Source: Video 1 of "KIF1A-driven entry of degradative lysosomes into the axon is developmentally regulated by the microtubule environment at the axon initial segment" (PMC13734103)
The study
The authors culture hippocampal neurons from embryonic rats, change the level or form of the kinesin-3 motor KIF1A, and follow lysosomal vesicles in dendrites and axons at different stages of maturation.

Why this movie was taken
It covers the immature stage, day in vitro 3 (DIV3), before the axon initial segment is fully developed. Live spinning-disk imaging of the proximal axon in two neurons. Top panel: control expressing mNeonGreen alone (mNG). Bottom panel: neuron expressing mNeonGreen-tagged mouse KIF1A (mNG-KIF1A). Green is mNG or mNG-KIF1A; magenta is SiR-Lysosome (SiR-Lys), a fluorogenic probe for active cathepsin D that marks degradative lysosomes; overlap looks white. Arrowheads, when shown, mark example vesicles chosen by the authors as moving anterogradely (away from the cell body). The clock runs from 0.00 to 29.85 s over 200 frames, about 0.15 s apart. No scale bar is visible in the frames seen, and which end faces the cell body is not stated.

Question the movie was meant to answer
How do SiR-Lys vesicles and the green signal move along the proximal axon, do they move together, and does this differ between the two panels?

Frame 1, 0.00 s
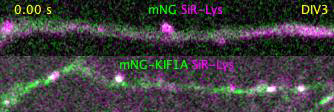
These are the proximal axons of two young hippocampal neurons, supply lines in which lysosomes made and matured mainly near the cell body travel on microtubules. In axons generally, microtubules point their plus ends away from the soma, so kinesins such as KIF1A drive cargo outward and dynein brings it back. KIF1A is known to be largely autoinhibited when not bound to cargo and to work as a dimer on vesicles. At DIV3 the axon initial segment, which later filters traffic into the axon, is not fully developed. The experiment asks whether extra KIF1A rides on degradative lysosomes and changes their movement.

In the control, mNG fills the axon fairly evenly, as expected of a soluble protein with no cargo to bind. SiR-Lys reports active cathepsin D in a few compact lysosomes and in a longer, smoother stretch that could be crowded or tubular compartments, or just diffuse probe. In the other neuron, mNG-KIF1A gathers into spots and streaks, and several SiR-Lys lysosomes coincide with it, while at least one carries little. That suggests motor recruitment to lysosomes, but overlap in such a thin process could be mere proximity. Shared movement would be stronger evidence, and a single frame cannot show it.

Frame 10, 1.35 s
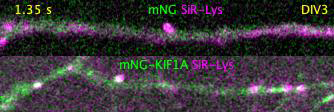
Motors are now sorting lysosomes individually in the mNG-KIF1A axon. Two neighbouring SiR-Lys lysosomes travel the same way. The first advances through most of the interval; the one ahead creeps, then speeds up after about 0.9 s, as an engaging motor or a released tether might produce. A bright mNG-KIF1A streak between them advances in the same direction, which favours motor on moving carriers over chance overlap, though it could sit on separate unlabelled vesicles. The leading lysosome also looks less overlapped while moving, possibly because the two channels were captured slightly apart in time.

Beyond the bend, another KIF1A-positive lysosome runs steadily the opposite way, while a fainter spot heads toward the bend. Two strongly overlapping lysosomes stay put, so KIF1A presence alone does not dictate motion; dynein or anchoring probably competes. The soma side is unknown, so anterograde cannot be assigned.

In the control, the central lysosome barely shifts and mNG stays diffuse.

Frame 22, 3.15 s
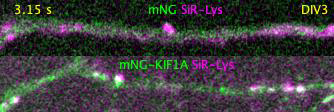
KIF1A carriers now stream in one direction through the mNG-KIF1A axon. One streak climbs toward the bend, while others run down from it and along the straight stretch. KIF1A walks to microtubule plus ends and axonal plus ends usually face outward, so this direction is probably anterograde. The KIF1A-positive lysosome moving the other way, steadily and then more slowly, is thus probably hauled by dynein with KIF1A as an idle passenger. The climbing streak appears to slide past it.

Co-transport also shows: a faint SiR-Lys lysosome carrying KIF1A rounds the bend with the stream and nears the parked lysosome beyond it.

In the straight stretch, the nearest lysosome of the row has parked and the middle one slips back before edging forward again, yet the KIF1A streak from among them runs straight on and continues beyond. This weakens my earlier suggestion that it was driving those lysosomes; it more likely rides a separate, unlabelled vesicle.

In the control, a faint SiR-Lys vesicle runs steadily in from one edge along the axon, so endogenous motors can sustain a long run. Another lysosome creeps inward from the same edge, the central one stays parked, and mNG remains diffuse.

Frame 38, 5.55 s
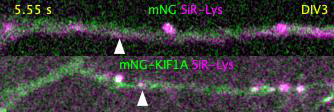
Traffic now has a direction in both axons. The authors' arrowheads, placed on vesicles chosen as anterograde, advance the same way as the KIF1A stream, supporting outward, plus-end-directed transport.

In the mNG-KIF1A axon, the incoming KIF1A-positive lysosome meets the parked one. About half a second later, a small vesicle carrying both signals leaves the far side and runs outward, while the parked lysosome stays. It is probably the same carrier passing an obstacle: the faint SiR-Lys left on the near side was already waiting there before the carrier arrived, so it is a separate lysosome rather than a remnant. KIF1A spots lacking obvious SiR-Lys run ahead, presumably on other cargo. The KIF1A-positive lysosome going the other way exits somaward, consistent with dynein hauling it. In the distal row, the middle lysosome nudges its neighbour, then slips back, perhaps through opposing motors or a tether.

Control lysosomes also move both ways: a bright one has entered from the distal side and runs steadily somaward, while the marked outward vesicle, the faint one that set off earlier, keeps going without a pause. Endogenous motors, then, already provide two-way transport.

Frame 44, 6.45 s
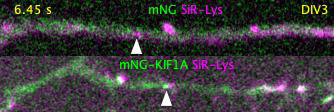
Outward lysosome transport is now sustained in both axons, and it looks faster with extra KIF1A. The marked mNG-KIF1A vesicle runs without a pause, covering about 1.4 times the on-screen distance of the marked control vesicle, though this is one pair and assumes equal scale. Its SiR-Lys spot trails a KIF1A spot, closes on it and then overlaps it brightly. The lysosome may be catching up with a separate KIF1A carrier, so its own motor load remains uncertain. The slight final offset is weak evidence for separation, because the parked lysosome shows it too. Another KIF1A patch without clear SiR-Lys follows outward.

In the distal row, the nearest KIF1A-positive lysosome apparently stretches or shifts outward while its neighbour creeps back, suggesting competing motors or crowding. A spot with both signals appears at the somaward edge.

In the control, the bright lysosome continues somaward, probably by dynein, speeding up and then slowing. The central one stays parked, and mNG marks no carriers.

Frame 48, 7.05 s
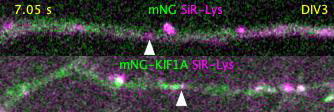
Outward transport of the marked lysosome continues, and this interval strengthens the case that mNG-KIF1A travels with it: SiR-Lys stays just ahead of the same KIF1A spot throughout, though it dims and separates slightly at the end. Sequential channel capture could shift a moving vesicle this way, so the order does not show that KIF1A sits at its rear. More KIF1A follows in convoy without clear SiR-Lys, probably on other cargo. The speed difference I suggested earlier narrows: the marked KIF1A vesicle covers only about 1.15 times the control's on-screen distance.

Near the soma side, a faint vesicle carrying both signals climbs outward toward the bend. In the distal row, the middle lysosome advances almost to its parked neighbour, while the elongated KIF1A-positive compartment resolves into two spots, one drifting somaward. Two vesicles may be separating, or opposing motors may be pulling one apart.

In the control, the bright somaward lysosome slows, while the central one remains parked.

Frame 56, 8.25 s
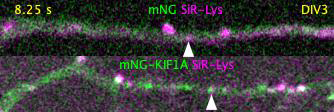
Endogenous motors alone now move a lysosome at least as fast as any boost from extra KIF1A: the marked control vesicle covers about 1.3 times the on-screen distance of its mNG-KIF1A counterpart. My earlier suggestion of a speed advantage therefore no longer holds for this pair. The control vesicle slips past the parked central lysosome without visibly pausing, so that lysosome's immobility is probably its own anchoring or inactive motors rather than a blocked axon. The bright lysosome opposite keeps running somaward, more slowly than before.

In the other axon, co-transport gains support: as the marked lysosome accelerates, a small KIF1A spot stays just behind it while both pull away from the trailing streak. SiR-Lys then fades, so the final overlap is uncertain. Another KIF1A spot leaves the parked lysosome outward, followed by faint SiR-Lys, probably the dim lysosome that had waited there. At the bend, a lysosome with some KIF1A appears in the mouth of a side process that joins the axon, so this stretch probably receives traffic from a branch.

In the distal row, one lysosome carrying KIF1A runs outward into the KIF1A-poor middle one, which then slips back. A fainter spot showing both signals lies beyond, probably the runner having squeezed past.

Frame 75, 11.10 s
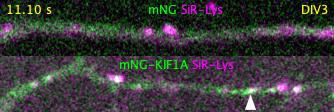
Opposing motors now carry lysosomes past one another in the control axon. The marked vesicle continues outward at a nearly constant pace and crosses the bright somaward lysosome, which then slips past the parked central one and emerges on its soma side, somewhat slower. Tracks are evidently not blocked, and the central lysosome is probably held by its own tether or inactive motors.

With mNG-KIF1A, the marked lysosome instead advances in bursts, covering about half the control's on-screen distance while both are marked. A KIF1A spot draws ahead of its SiR-Lys before trailing KIF1A closes in; this weakens my case for stable co-transport. A fast lysosome with KIF1A just behind it emerges beyond the distal row and runs out of view, so the row can be passed. A fainter SiR-Lys vesicle runs outward behind the marked one and gains on it, while another faint one runs somaward.

The lysosome in the side process waits for about a second, then enters the axon, runs outward with little obvious KIF1A and stops against the KIF1A-rich parked one. On the soma side, a vesicle carrying both signals climbs almost to the bend, reverses and drifts back until it meets another climbing one. Switching direction while KIF1A is aboard suggests that dynein, or loss of kinesin engagement, can override the motor.

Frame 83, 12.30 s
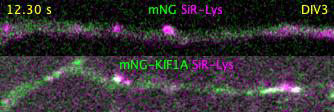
KIF1A carriers now bunch up against the stationary distal lysosomes, where many motors bring cargo outward into a crowded stretch. The marked vesicle advances in short steps until its arrowhead disappears. The KIF1A streaks around it then close on the row and overlap it brightly by the end, while the lysosomes there barely move. The overlap therefore probably reflects convergence, and the marked lysosome can no longer be followed separately.

Nearer the bend, the lysosome stopped against the KIF1A-rich parked one overlaps it for most of a second. A SiR-Lys spot with little KIF1A then leaves on the outward side. The lysosome probably slipped past a temporary obstacle, although the parked one could have released another vesicle. On the soma side, a KIF1A spot without obvious SiR-Lys reaches the bend ahead of a slower carrier showing both signals.

In the control, the bright lysosome continues somaward with only a brief slowing, as dynein would carry it, while the central one stays parked and mNG diffuse.

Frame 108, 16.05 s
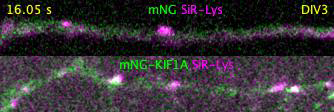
KIF1A carriers now clear the distal crowd in convoys, lysosomes leave between pauses, and one KIF1A spot goes the other way. After the KIF1A streaks thin out and run on, a SiR-Lys vesicle with little KIF1A appears beyond the row and continues outward. It could be the formerly marked lysosome, while two row members stay behind.

The contrary KIF1A spot, with little or no SiR-Lys, runs somaward from the crowd along the straight stretch, probably on other cargo pulled by dynein. In sympathetic neurons, KIF1A likewise accompanies cargo in both directions (PMC5132087). It crosses the escaped lysosome, stalled for over a second, just as that lysosome restarts. The brief KIF1A overlap there is therefore a passing carrier, not evidence of motor engagement; untagged motors or release from a tether could explain the restart.

The carrier with both signals passes the bend with SiR-Lys slightly ahead of KIF1A, then slows beside the parked lysosome, where the signals coincide. Alignment on slowing fits a channel-timing offset, so true co-transport gains support. The carrier finally merges optically with the parked lysosome; this need not be fusion.

In the control, the somaward lysosome slows about fourfold from 13 s on meeting a faint SiR-Lys compartment, then creeps past. Crowding, transient contact or weaker dynein pull could explain this.

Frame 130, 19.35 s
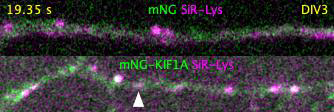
Lysosomes now leave the pause site beyond the bend one after another, so the parked lysosome there does not block the mNG-KIF1A axon. A small SiR-Lys vesicle emerges on its outward side and runs on steadily. It is probably the carrier that merged with it optically earlier, which argues against fusion. The newly marked vesicle, faintly carrying both signals, slows on approach, slips past within about half a second, then speeds up, as relief from crowding or stronger motor engagement would predict. Ahead, the escaped lysosome runs, stops and runs again, showing KIF1A overlap while paused. Motor presence alone therefore does not ensure motion.

A KIF1A spot, probably the somaward one seen before, appears to continue over the bend toward the soma. Another lysosome rounds the bend outward with KIF1A trailing, while a faster carrier closes on a slow one behind it. The distal pair stays put.

In the control, the somaward lysosome has almost stopped, while a fainter SiR-Lys vesicle enters from the soma side and runs outward almost level with it. The central lysosome finally jumps somaward, exposing a fainter SiR-Lys compartment: probably two neighbours separating, or one being stretched. Its anchoring was therefore temporary.

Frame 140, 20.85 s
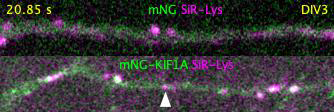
Lysosomes in the mNG-KIF1A axon start and stop independently, even on the same stretch. The marked vesicle runs outward, slows around 20 s and recovers, ending as a compact SiR-Lys spot with little KIF1A of its own. A small vesicle ahead, showing both signals, goes about 1.6 times as far without an obvious pause. The escaped lysosome sprints, then brakes over about half a second and stalls beside the distal pair, gaining KIF1A overlap as it slows. Crowding or tethering there probably outweighs motor pull.

The lysosome that rounded the bend stalls behind the parked one. The KIF1A spot trailing it catches up, and a similar spot then appears beyond both, so that KIF1A probably rode other cargo. On the soma side, a lysosome climbs with KIF1A and ends elongated, KIF1A-rich at the rear: two vesicles aligned, or one stretched.

In the control, the fainter outward vesicle slips past the nearly stalled somaward lysosome on the opposite edge of the axon, so opposing traffic passes there without a collision stop. The stalled lysosome dims, probably by drifting out of focus. The fainter central compartment edges outward from its stationary neighbour, favouring two separate lysosomes over stretching, and a bright lysosome appears at the somaward edge.

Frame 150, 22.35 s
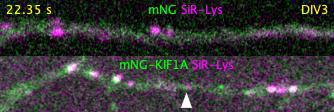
Outward transport dominates in both axons, and lysosomes without extra KIF1A again move at least as fast. In the control, the bright lysosome from the somaward edge runs outward almost without pause, covering about 2.7 times the on-screen distance of the marked mNG-KIF1A vesicle, whose advance is slow but steady. It ends alongside the earlier somaward lysosome, now stalled and dimmer on the opposite edge of the axon, while the central pair stays put. Endogenous kinesins suffice for this run, though two vesicles cannot measure KIF1A's effect.

With mNG-KIF1A, the elongated soma-side compartment resolves into two carriers showing both signals. Both climb outward, the leader rounding the bend and pulling ahead, which favours separate vesicles over one being stretched.

The lysosome stalled behind the parked one overlaps it for roughly a second, then a KIF1A-poor spot emerges on the outward side. Similarly, the escaped lysosome moves into the nearer distal one, and a KIF1A-poor spot then sits between the pair. Both probably squeezed past, although exchange of identity cannot be excluded. The small vesicle ahead of the marked one slows sharply just short of this row, so crowding may be slowing arrivals.

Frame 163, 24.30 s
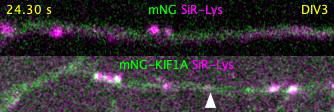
Lysosomes in the mNG-KIF1A axon are waiting and then escaping at both crowded sites, as temporary obstacles would produce. In the distal row, the KIF1A-poor lysosome between the pair moves into the outermost one, emerges beyond it within about half a second and runs outward to the edge of view. It probably squeezed past, so little visible tagged KIF1A is needed for a sustained run; endogenous kinesins could power it. The small vesicle that slowed short of the row moves on and merges optically with the nearer row member, which briefly elongates.

Near the bend, two carriers with both signals slow into a queue behind the parked lysosome. The KIF1A-poor one that had just passed it speeds up, then brakes in open axon, so crowding is not the only brake. The marked vesicle creeps outward, faster late on; its faint KIF1A overlap is inconclusive.

In the control, the bright outward runner halts while its dimmer neighbour, stalled for several seconds, resumes its somaward run, probably on dynein, covering about twice the marked vesicle's on-screen distance. The two stay resolved on opposite edges of the axon, so they passed without exchanging places; one restarting as the other stops may be coincidence or brief contact. The central pair stays put.

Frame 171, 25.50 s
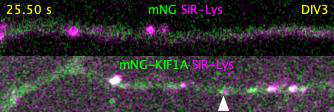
Lysosomes in the control axon also pause and restart without extra KIF1A. The bright outward runner stays parked until about 25.05 s, then resumes outward quickly, covering more on-screen distance in under half a second than the marked mNG-KIF1A vesicle does in the whole interval. Its halt was a pause, probably through motor detachment or transient tethering. Its former neighbour slips out somaward, and the central pair drifts slightly that way together.

With mNG-KIF1A, the queued carriers close stepwise on the parked lysosome until they merge optically; none has yet emerged, so passing and fusion remain open. The lysosome that braked in open axon resumes outward. A KIF1A spot pulls ahead of the marked vesicle, apparently reaching a slower KIF1A patch, although the vesicle ends with some KIF1A overlap. Beyond the outermost distal lysosome, a small KIF1A-positive spot with faint SiR-Lys emerges and moves outward, possibly the vesicle that recently merged optically with the row.

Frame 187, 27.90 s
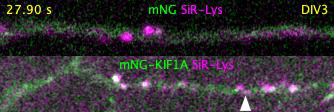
Lysosomes in the mNG-KIF1A axon now get past the parked one near the bend. A carrier with both signals emerges outward by about 26 s, runs, then halts in open axon around 27.2 s; a second follows more slowly. The parked lysosome remains, so the queue probably squeezed past without fusing. Because tagged KIF1A is still visible on the halted carrier, motor disengagement, tethering or dynein opposition probably stopped it.

Farther out, the KIF1A-poor lysosome runs without an obvious stop, covering about 2.6 times the marked vesicle's distance and nearly catching it. The marked vesicle stalls after about 27.4 s, short of the stationary distal pair. The small spot beyond that pair runs to the edge of view.

In the control, the bright runner passes a faint SiR-Lys compartment, brakes after about 26.7 s and stops short of the central pair. Its on-screen distance nearly matches that of the KIF1A-poor lysosome. Stop-and-go outward transport is thus shared, probably reflecting local tethering, crowding and changing motor engagement more than visible KIF1A load.

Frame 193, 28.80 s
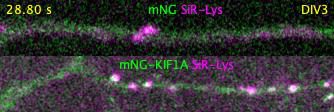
Retrograde transport now shows up in the crowded distal stretch of the mNG-KIF1A axon. The nearer of the two lysosomes I called stationary runs somaward until about 28.35 s, then slows as it meets the marked vesicle. A KIF1A-rich patch with little SiR-Lys stays near its old site. The lysosome was therefore mobile, and it probably shed its KIF1A overlap because that KIF1A sat on another carrier or site, with dynein taking over. The marked vesicle had just edged outward, but after the two overlap its arrowhead disappears and it can no longer be followed separately. Farther out, another SiR-Lys vesicle enters somaward, ending with clear KIF1A overlap, so carrying this motor does not enforce outward movement.

Near the bend, the second escaped carrier creeps outward steadily, increasingly SiR-Lys-dominated, toward the halted one, which has barely shifted.

In the control, the bright runner waits until about 28.2 s, hops outward within roughly 0.4 s, then stalls against the parked central lysosomes. Contact alone does not show fusion.

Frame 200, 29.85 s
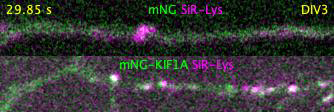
Outward transport restarts in the mNG-KIF1A axon. The halted carrier beyond the bend and the one behind it now run outward almost in parallel, each showing both signals and keeping their spacing. The halt was therefore temporary. KIF1A stays close behind SiR-Lys on both, which supports co-transport, with channel timing probably explaining the offset. The parked lysosome stays put, and a KIF1A spot without obvious SiR-Lys apparently runs outward to the distal crowd.

There, the overlapping lysosomes spread apart again into a KIF1A-poor somaward spot and a KIF1A-richer outward one, so fusion is unlikely, though identities are uncertain. Farther out, the KIF1A-positive vesicle creeps somaward, probably under dynein.

In the control, the runner and central lysosomes compact into one mass late on, through crowding or passing; none emerges. Overall, mNG stays diffuse while some lysosomes travel with mNG-KIF1A, but both axons show two-way, stop-and-go traffic, and these two neurons show no consistent speed gain.

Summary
Microtubule motors supply the young axon with degradative lysosomes made and matured mainly near the soma. Axonal plus ends usually face outward, so kinesins such as KIF1A carry cargo outward and dynein probably returns it. Both axons showed two-way, stop-and-go traffic. In the control, a faint lysosome ran outward along the whole visible axon from about 1 to 13 s. A bright one ran somaward from about 3 s, crossed it near 9 s, slowed sharply near 13 s, almost stopped by 16–17 s and resumed somaward near 22.5 s. The central lysosome stayed parked until it jumped somaward near 19 s. Another ran outward from 21 s with pauses, then compacted with the central pair by 29.85 s. In the other axon, mNG-KIF1A streamed mainly outward, some with SiR-Lys and some without. Lysosomes slowed or queued at a parked KIF1A-rich lysosome beyond the bend and in a distal row, and several then probably squeezed past (4–28 s). Two carriers showing both signals ran on in parallel at the end. Local tethering, crowding and changing motor engagement probably set these pauses.

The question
The movie answers partly. SiR-Lys lysosomes move both ways in both axons, mostly outward with mNG-KIF1A. mNG stays diffuse and marks no carriers, whereas mNG-KIF1A forms moving spots. Some travel with SiR-Lys: the best evidence is the pair that keeps both signals from the soma side (about 19 s) to the end. The marked vesicle at 6.45–8.25 s is weaker, because its KIF1A spot joined it in transit and later drew ahead. Other KIF1A spots run without obvious SiR-Lys, and some lysosomes carry little KIF1A (24.30 s). SiR-Lys leads KIF1A on outward carriers but not on a somaward one, as sequential channel capture would produce. The clearest difference is KIF1A's punctate, mobile distribution, not lysosome speed: the control vesicle was faster at 8–11 s. More SiR-Lys vesicles also crossed the middle stretch outward with mNG-KIF1A, about six against one or two, although haze in the control may hide faint ones. Two neurons cannot establish an effect on speed or number, and outward direction rests on the authors' arrowheads.

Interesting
First, a KIF1A-rich lysosome stayed parked just beyond the bend for all 30 s while others passed. A thin KIF1A-positive process lies beneath it throughout, clearer late on, so it may sit at a branch or adhesion site. Another side process at the bend delivered a lysosome (8–9 s). Parking is clear; the branch is a guess. Membrane and microtubule labels, with actin disruption, would test anchoring.

Second, KIF1A also moved against the outward stream: on lysosomes (0–4 s, and after 28 s), on one that reversed near the bend (9–11 s), and on a spot with little or no SiR-Lys (12–19 s). In sympathetic neurons KIF1A accompanies cargo both ways (PMC5132087), so it may ride inactive while dynein pulls. The movement is fairly certain, the mechanism is not. Dynein inhibition and a constitutively active KIF1A mutant, with simultaneous two-channel imaging, would test it.

Third, KIF1A-poor lysosomes made sustained outward runs (22–28 s), while KIF1A spots without SiR-Lys ran separately. Kinesin-1 also couples to lysosomes (PMC7478246), so it or untagged KIF1A may drive the former. The latter may be synaptic or dense-core vesicle precursors, or LAMP1 vesicles without active cathepsin D: in the authors' LAMP1 movie at this stage, some LAMP1 vesicles lack SiR-Lys. I am moderately sure of the separation. Selective motor knockdown and co-labelling with LAMP1, synaptic vesicle and dense-core markers would distinguish them.

